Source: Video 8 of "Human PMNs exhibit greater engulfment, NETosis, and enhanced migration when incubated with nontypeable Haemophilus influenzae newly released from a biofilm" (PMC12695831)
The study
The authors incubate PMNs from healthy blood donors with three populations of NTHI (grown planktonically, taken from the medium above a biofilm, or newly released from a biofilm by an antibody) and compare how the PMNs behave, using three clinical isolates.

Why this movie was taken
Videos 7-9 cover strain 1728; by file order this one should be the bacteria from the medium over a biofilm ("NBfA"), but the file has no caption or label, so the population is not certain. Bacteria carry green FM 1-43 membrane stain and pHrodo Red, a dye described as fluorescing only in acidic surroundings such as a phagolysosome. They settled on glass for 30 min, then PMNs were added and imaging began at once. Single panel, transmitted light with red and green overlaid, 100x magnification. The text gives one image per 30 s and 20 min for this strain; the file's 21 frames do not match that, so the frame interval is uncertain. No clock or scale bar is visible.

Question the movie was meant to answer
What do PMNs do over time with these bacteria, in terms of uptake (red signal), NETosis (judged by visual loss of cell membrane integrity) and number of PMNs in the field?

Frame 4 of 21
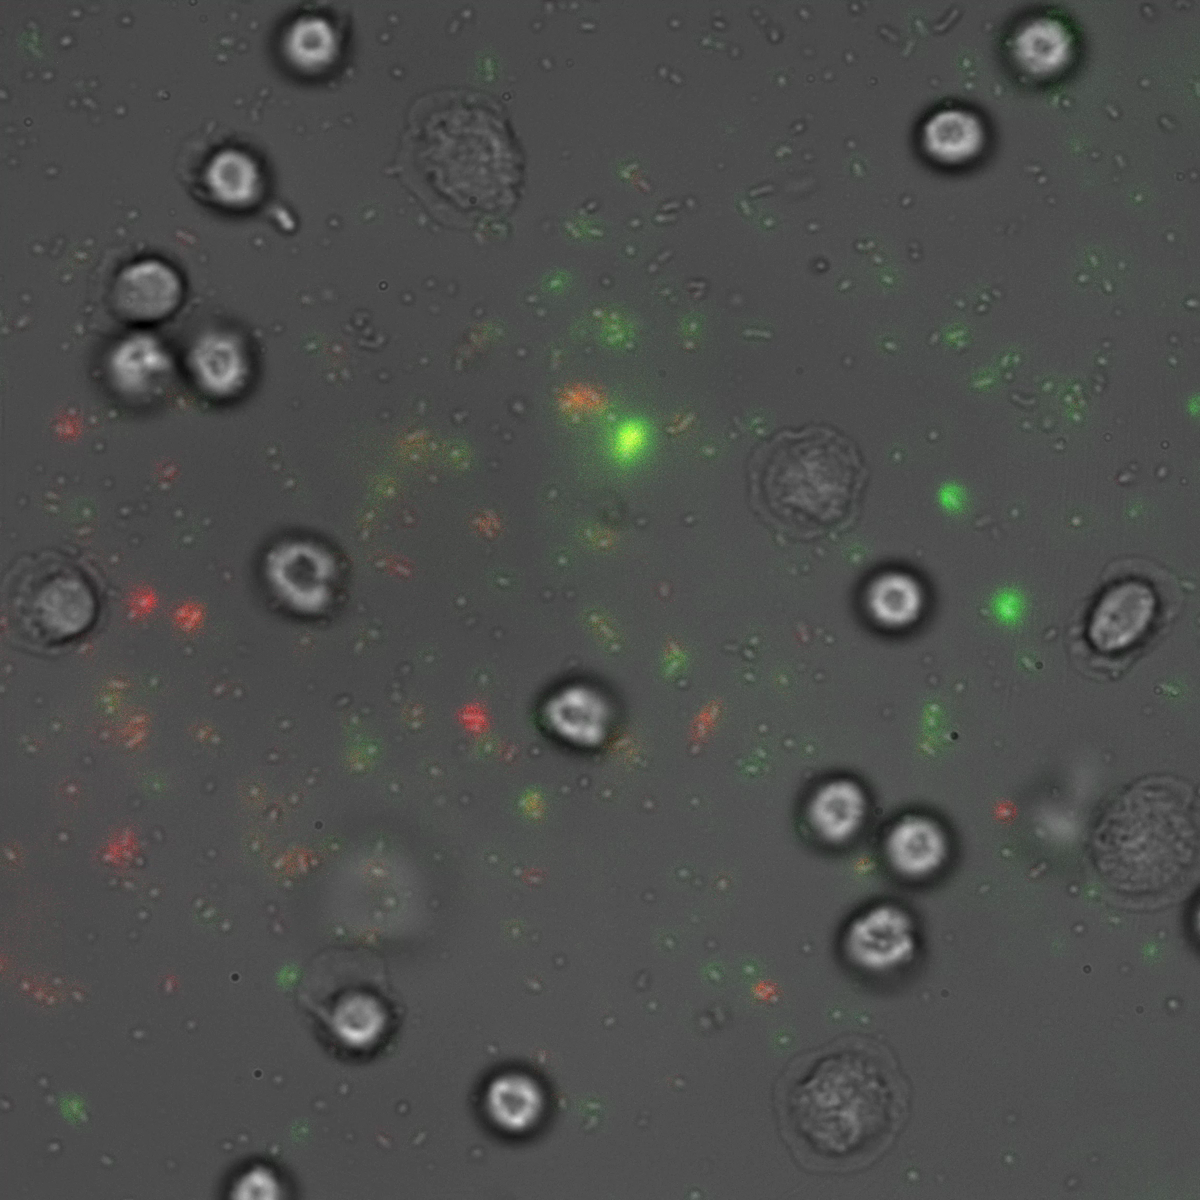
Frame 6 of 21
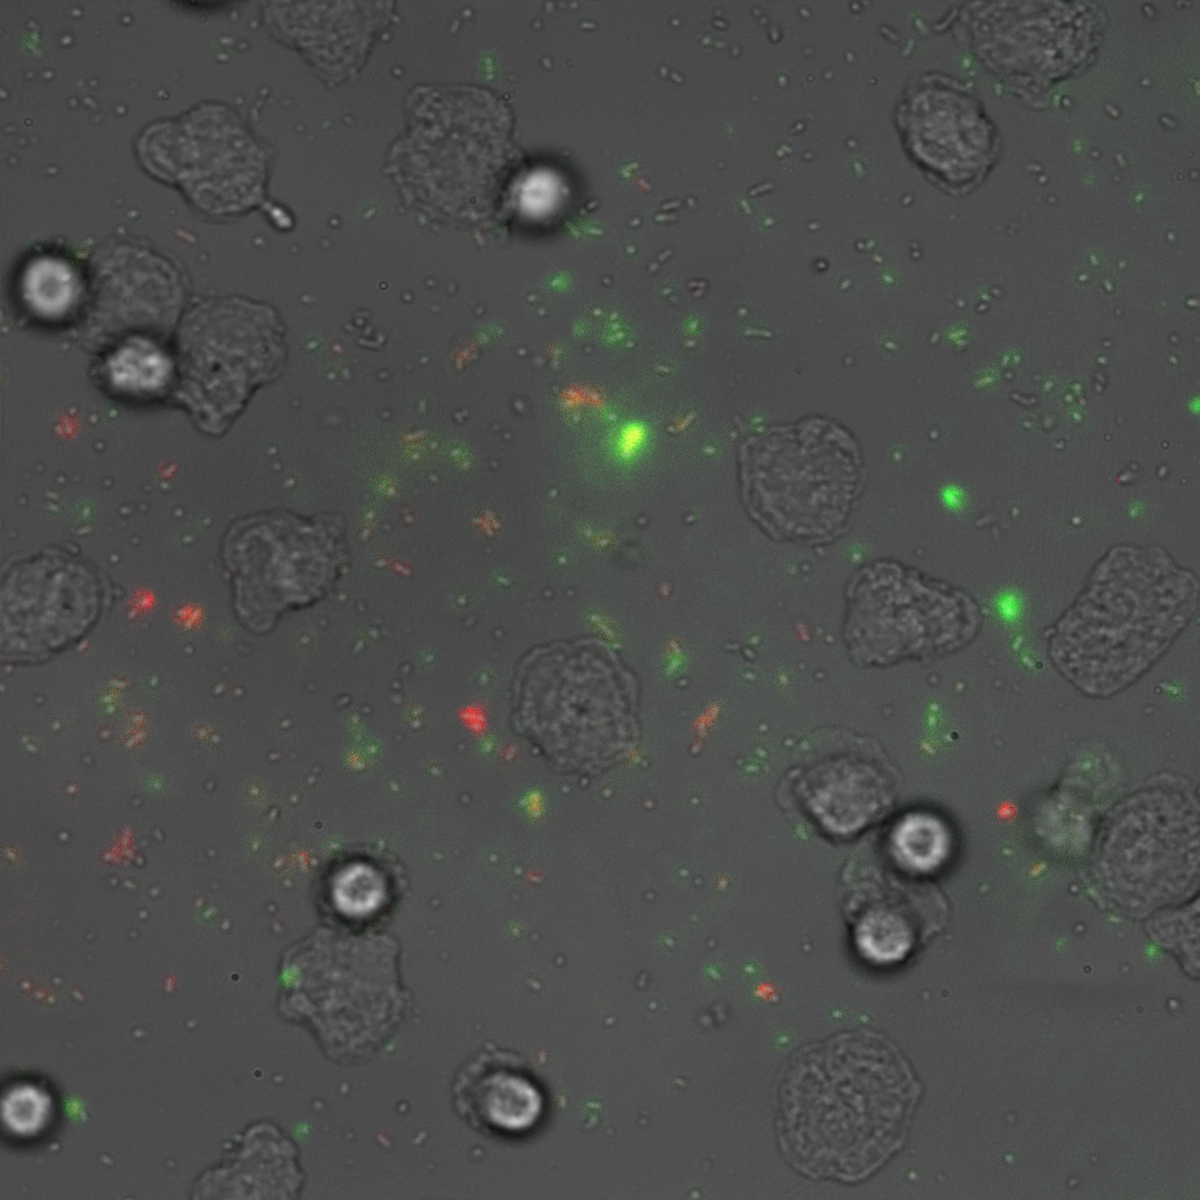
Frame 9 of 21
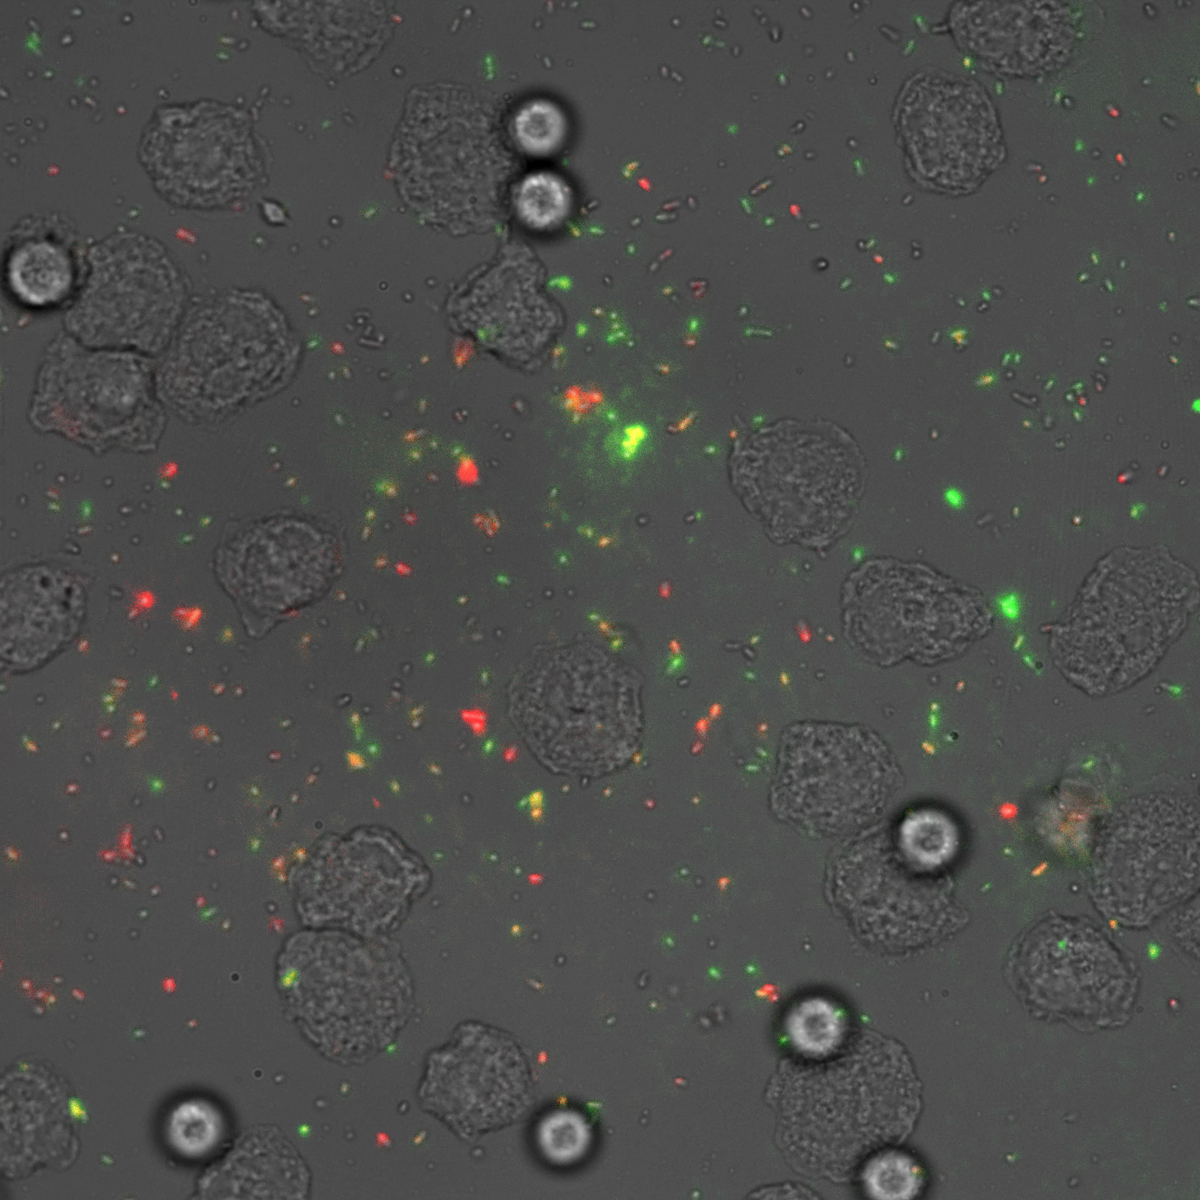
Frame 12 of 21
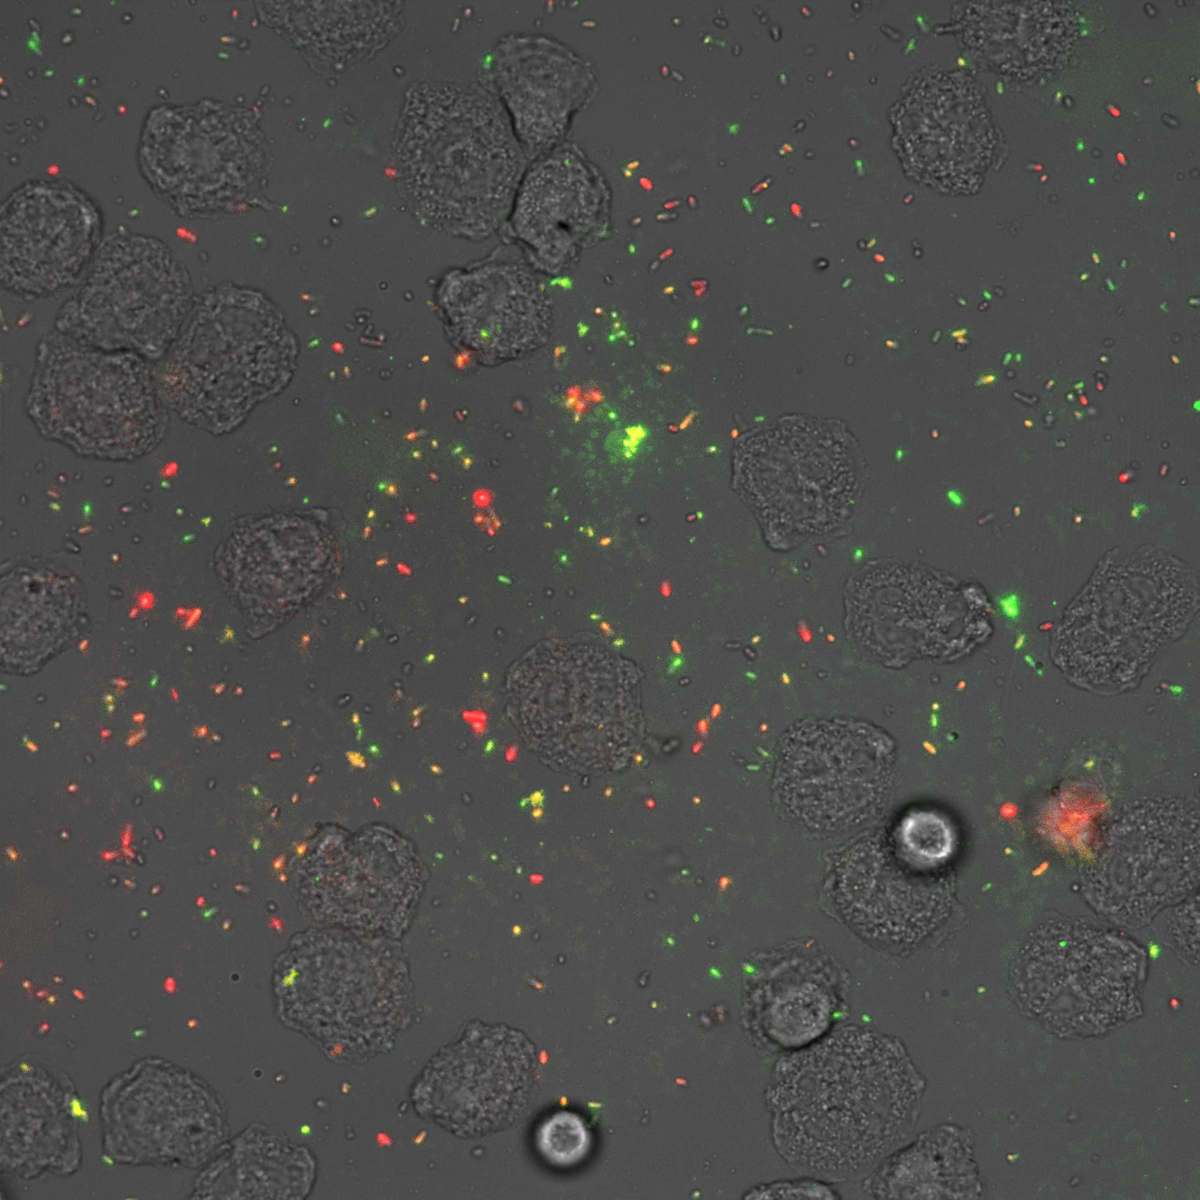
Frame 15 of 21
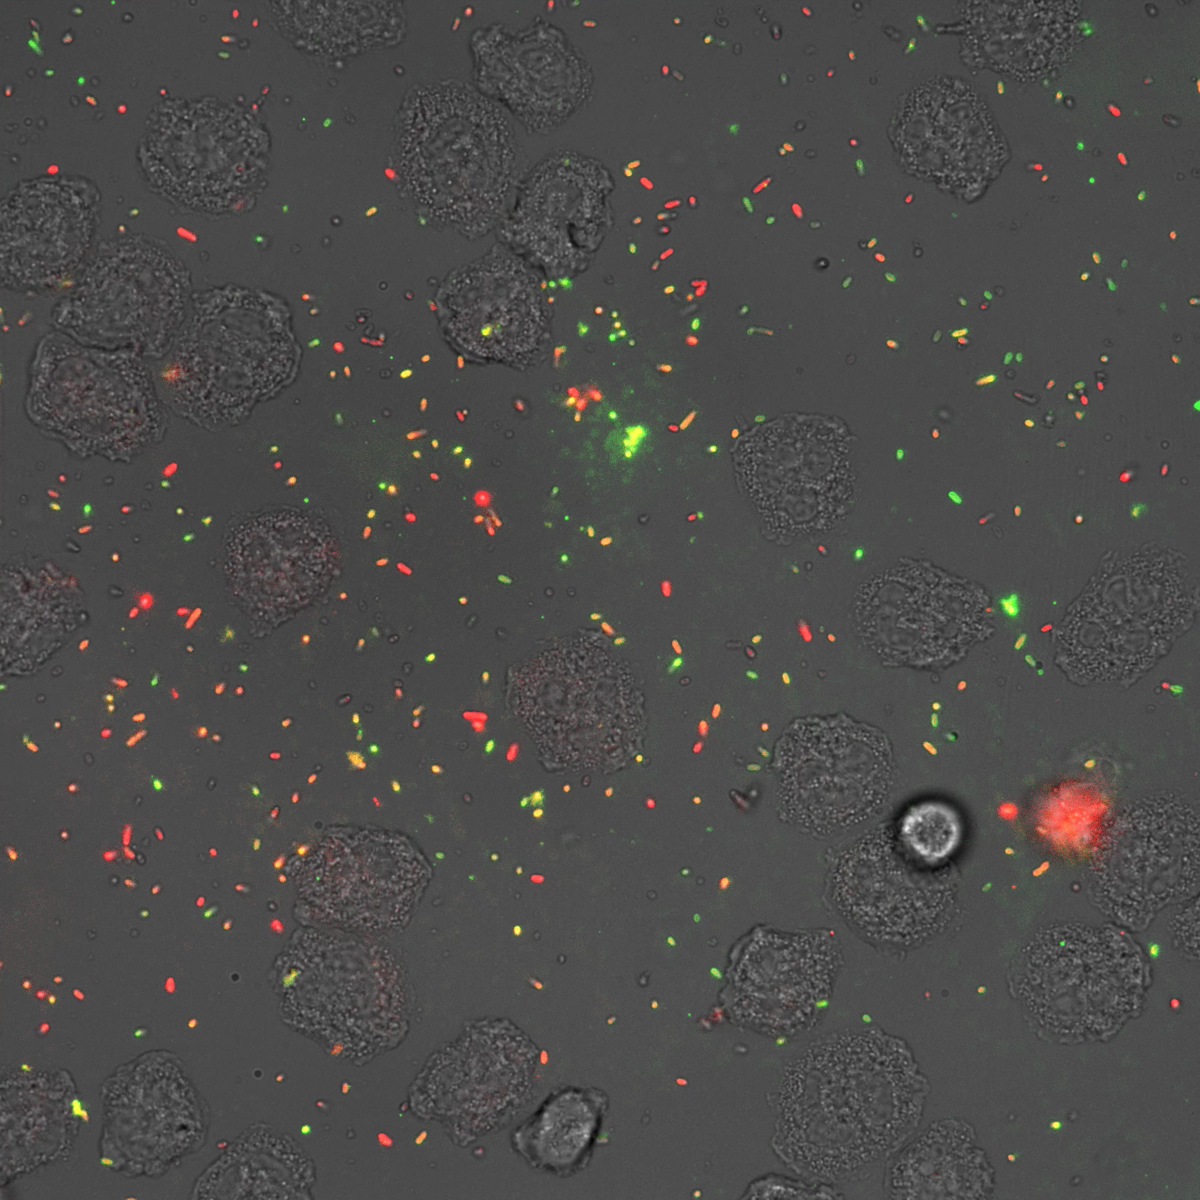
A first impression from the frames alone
One ill-defined body fills with pHrodo while neighbouring neutrophils show only grains. Seen: a blurred body appears in frame 4, carries diffuse FM 1-43 by frames 5-7, gains pHrodo from about frame 8, and becomes the brightest pHrodo object by frames 16-21, without visible engulfment and with little change in shape. Known: pHrodo is used here as a sign of acidic phagolysosomes, and both dyes can bind exposed membrane or cell contents. Inference: a neutrophil damaged before it settled, a fragment of NET or debris may be taking up dye slowly from the medium or nearby bacteria. If so, a dead cell would be the strongest apparent 'phagocytosis' in the field. The sequence of FM 1-43 first and pHrodo later is also unexplained.

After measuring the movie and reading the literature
Brightest "eating" signal: one ragged, unspread body
In this one movie, the brightest red object, which alone supplies about a fifth of the displayed red signal used as a sign of bacteria being eaten, is a single ragged body that never spreads and is not seen to engulf anything; whether it is a damaged cell was not tested.

The test that would decide this cannot be run: there is no DNA or viability dye, z-stack, pH-collapse or dye-only control. What follows concerns one body in one movie.

Neutrophils that eat pHrodo-labelled bacteria should redden as the bacteria enter acidic compartments. Here the brightest red object does not look like a feeding neutrophil. A blurred body drops in at frame 4, is two-lobed and ragged by frame 5 and never spreads. Its mean displayed red climbs from 0.6 at frame 4 to 117 at frame 21, despite clipping, and it then holds 22% of the red in the field. At its centre the red is 172, against at most 14 in 10 of 10 spread neutrophils sampled and 1.5 in one neighbouring round cell. The touching neutrophil reaches about 1. A whole-field search finds no other extended patch as bright.

The reported order, green before red, is weaker. Immobile bacteria across the field lose and regain displayed red at the same frames while focus sharpens, so the onset is partly optical. The later rise is not: from frame 14 nearby bacteria stay flat while the body nearly doubles. Red starts along rod- or line-like structures that are also green, so bacteria in, on or beneath the body are a likely source.

My leading guess, at even odds, is a neutrophil damaged before it settled that took up or held bacterial label. Several measurements cut against it. Its stillness is nearly matched by an intact-looking round cell. Diffuse red also appears in spread cells in Video 9 (23 patches) and Figure 1I, and in an intact-looking round cell in Video 7 (17.5). The chief rival, a cell that had already eaten and was dying with acidified cargo, fits these well; pHrodo beads co-localise with exploded nuclei in NETosing neutrophils.

Slow filling repeats in 0 of 2 other readable movies. Video 9 has two very bright unspread bodies, but they appear bright at once, at least one with a clean round edge. Three more movies decoded to two frames and were unusable.

The paper shows this body in Supplementary Figure 1B e and f, without comment, in an uptake and NETosis series. Many bacteria lying free on glass are red too, so red alone does not prove a phagosome. That, and the weight one body can carry in a whole-field reading, is a modest technical caution; how the paper sampled its AFU is unclear.

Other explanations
1) A neutrophil that had already ingested many bacteria, acidifying them and/or dying by NETosis (35%). For: red starts on rod-like green structures; green later falls from 11 to 6.7, which the supplement attributes to uptake; diffuse red in many cells elsewhere; pHrodo beads and exploded nuclei co-localise in NETosing neutrophils. Against: ragged at arrival, no engulfment seen, fills the whole body. The green fall is also compatible with bleaching: bacterial green falls too after frame 16. 2) A clump of bacteria/biofilm matrix or NET debris (10%). For: irregular, line-like inclusions. Against: size near a round neutrophil, cell-like lobes. 3) Focus, display or bleed-through as the whole explanation (5%). For: focus and bacterial red change over frames 6-14. Against: the body nearly doubles in frames 14-21 while nearby bacteria are flat; green falls as red rises; neighbours stay dark. It does undermine the two-dye timing.

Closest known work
Nearest: PMC5979388 (opened passages): pHrodo beads, non-fluorescent in medium, redden in human neutrophils and co-localise with exploded nuclei before/at NETosis. Same: red in dying neutrophils. Different: engulfment is seen, beads and a nuclear dye are used. PMC12695831 (source, opened): same body in Supp. Fig. 1B within an uptake/NETosis series; no damaged-cell reading. PMC1624827 (opened passages): FM1-43 brightens when the plasma membrane is disturbed (Jurkat cells, electric pulses); supports green staining only. PMC13295431 (opened passages): pHrodo dark at neutral pH and reduces false positives; the passages do not test dead cells. PMC5699187 (abstract only): lipophilic dyes confound vesicle-uptake studies. Left as new: only the single example of a body ragged on arrival becoming the strongest pHrodo object; no opened passage describes that.

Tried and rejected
First region of interest was misplaced below the body; redone from the frame-21 red mask. The 'right_adj' circle overlapped the body and falsely gave 90; re-measured >25 px away gave 1.37. A radial-front analysis used a bad seed at the mask edge and was discarded. Stillness was tried as a sign of death and dropped, because the intact-looking round cell is nearly as still. Green bleed-through rejected; focus alone rejected for frames 14-21 but not for the onset. Four searches for dead-cell staining by pHrodo found no direct precedent.

